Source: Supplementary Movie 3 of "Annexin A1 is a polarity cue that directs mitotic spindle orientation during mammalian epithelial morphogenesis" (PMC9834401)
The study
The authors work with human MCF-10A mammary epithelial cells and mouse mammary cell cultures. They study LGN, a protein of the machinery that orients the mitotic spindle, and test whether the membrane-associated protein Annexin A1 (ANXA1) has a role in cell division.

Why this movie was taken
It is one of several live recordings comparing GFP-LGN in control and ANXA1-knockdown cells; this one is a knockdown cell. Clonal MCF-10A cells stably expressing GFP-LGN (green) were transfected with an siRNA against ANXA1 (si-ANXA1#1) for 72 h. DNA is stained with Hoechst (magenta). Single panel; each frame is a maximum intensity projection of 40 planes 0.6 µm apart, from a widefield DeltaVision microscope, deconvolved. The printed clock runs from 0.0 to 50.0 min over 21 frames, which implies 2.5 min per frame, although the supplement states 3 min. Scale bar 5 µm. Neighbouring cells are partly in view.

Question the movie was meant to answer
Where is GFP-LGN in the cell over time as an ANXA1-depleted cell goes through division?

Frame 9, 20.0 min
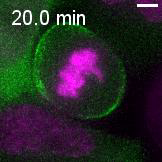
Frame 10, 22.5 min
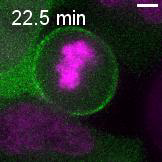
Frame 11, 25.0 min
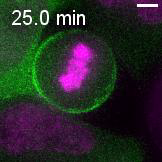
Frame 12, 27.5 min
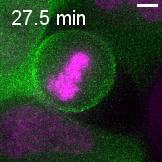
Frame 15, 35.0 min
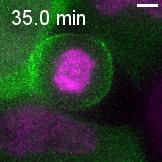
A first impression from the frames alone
The LGN-poor gap swaps from one plate end to the other, a slow reorganisation of the cortex during metaphase. Frames: two facing GFP-LGN arcs at 20.0 min become a horseshoe by 25.0 min, open beside the plate end away from the elongated neighbour. By 30.0-32.5 min the cortex beside the elongated neighbour has lost most of its LGN, and an arc has built at the opposite corner of the free side. Established: LGN normally faces the spindle poles, and a control cell of the study kept two pole-facing crescents. Inference: without ANXA1 the cortex may still bind LGN but lose the cue that holds it in place, so LGN domains wander rather than fail to form. Cell rounding was nearly finished, so shape change is a weak explanation.

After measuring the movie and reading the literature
Cortical LGN gap follows the off-centre chromosome plate
In one dividing cell treated to remove Annexin A1, the stretch of cell edge poor in the spindle-orienting protein LGN switched once from one end of the chromosome plate to the other, about one frame after the plate itself slid that way; the cause was not tested.

The cause is untested: this is one swap in one of three knockdown cells, absent in the one control cell, read from a projection without a membrane or spindle marker. The swap itself is there. GFP-LGN at the rim beside the upper-right end of the metaphase plate falls to 9-11 levels above the inside in frames 11-12 and recovers to 45 by frame 14. Beside the elongated neighbour it goes from 42 to 2. The green display level steps up between frames 11 and 12, but a global step cannot raise one end and empty the other, and neighbours hardly drift. The left rim lies under a bright neighbour and says nothing.

The first reader treated the plate as fixed. It slides along its own long axis, from 1.6 µm toward the upper right in frame 10 to 1.8 µm toward the lower left in frame 12, coming within 2-3 µm of the cortex. The LGN difference between the ends follows plate position one frame earlier, r -0.85 to -0.94, with almost no correlation at lag zero. These are six dependent pairs, with the lag chosen after looking.

The simplest reading is known biology: chromatin clears LGN from nearby cortex. In flattened HeLa cells GFP-LGN is lost within about 4 µm of DNA and returns where DNA has left (PMC7521479). The source paper cites such exclusion and separately reports larger plate displacement after knockdown (Fig. 4). Fig. 2a shows this cell once in metaphase, near frame 14, labelled central, so it misses the opposite gap three frames earlier. Several figures were not opened and are listed.

Three measurements resist a simple distance rule. The pole-facing lower-right arc drops from 47 to 13 with the plate still about 5.5 µm away. At frame 14 both ends are equally far from DNA but read 43 and 7; a delay could explain that one. Angle-by-angle correlations are mixed. A lost anchoring cue, or a roll of the cell, remains possible. The interval is uncertain, as clock and supplement disagree.

The control plate moves mainly along the spindle axis, so it does not show what a control cell would do if its plate slid. One other knockdown cell has an arc that changes side by eye; the other keeps its cap.

What remains is modest: in this cell the label 'central' depends on when it was sampled. Plotting LGN against plate-to-cortex distance in 3D, in many control, knockdown and rescue cells, would tell whether LGN mispatterning follows plate displacement or ANXA1 acts directly.

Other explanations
(1) First reader's reading: without ANXA1, LGN domains lose their anchoring cue and wander. For: lower-right loss not explained by DNA distance; the one control does not do it. Against: the plate-end gaps follow the plate; no rescue, 1 of 3 knockdown cells. About 20%. (2) 3D roll or tilt, stable crescents moving only in projection. For: the paper reports z oscillations in ~82% of knockdown cells; frame-15 plate looks tilted. Against: outline steady and plate edge-on (AR 2.0-2.4) in frames 11-14, but a roll about the spindle axis would keep it edge-on. Untestable in a MIP. About 20%. (3) Display step, drift or haze: the step at 11/12 coincides with the plate jump, and missing frames there cannot be excluded. Against: opposite changes at two ends, drift 2 px or less. About 5%. (4) Reverse direction, LGN pulling the plate to its richer end: LGN difference against the next plate step r 0.37-0.67, weaker, but not exclusive with the best explanation.

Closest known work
PMC7521479 (opened, passages): same - live GFP-LGN lost from cortex within about 4 µm of DNA, re-accumulating at depleted sites as the spindle moves, Ran-dependent; a model also gives bipolar movement. Different - flat Rap1*/STLC HeLa cells, mostly monopolar, basal cortex, no ANXA1. PMC9834401 (source, opened): reports exclusion above chromosomes and plate displacement separately. PMC5681225 (HMMR/PLK1/active Ran) and PMC6240335 (Plk1 and NuMA): abstracts only. Left as new: one example of the gap swapping in a round bipolar MCF-10A knockdown cell whose plate slides along its own axis.

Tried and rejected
First ellipse fits sat inside the rim; replaced by RANSAC ridge fits. Angle-by-angle correlation with DNA distance was weak and mixed. Neighbour-nucleus component tracking merged objects; template matching replaced it. Robustness to DNA threshold was not obtained (25 returned nothing). Movie 2 measurement returned nothing. In Movie 4 the fit follows the neighbour edge below, values not used. Lag analysis was not run on the control or on other knockdown cells.

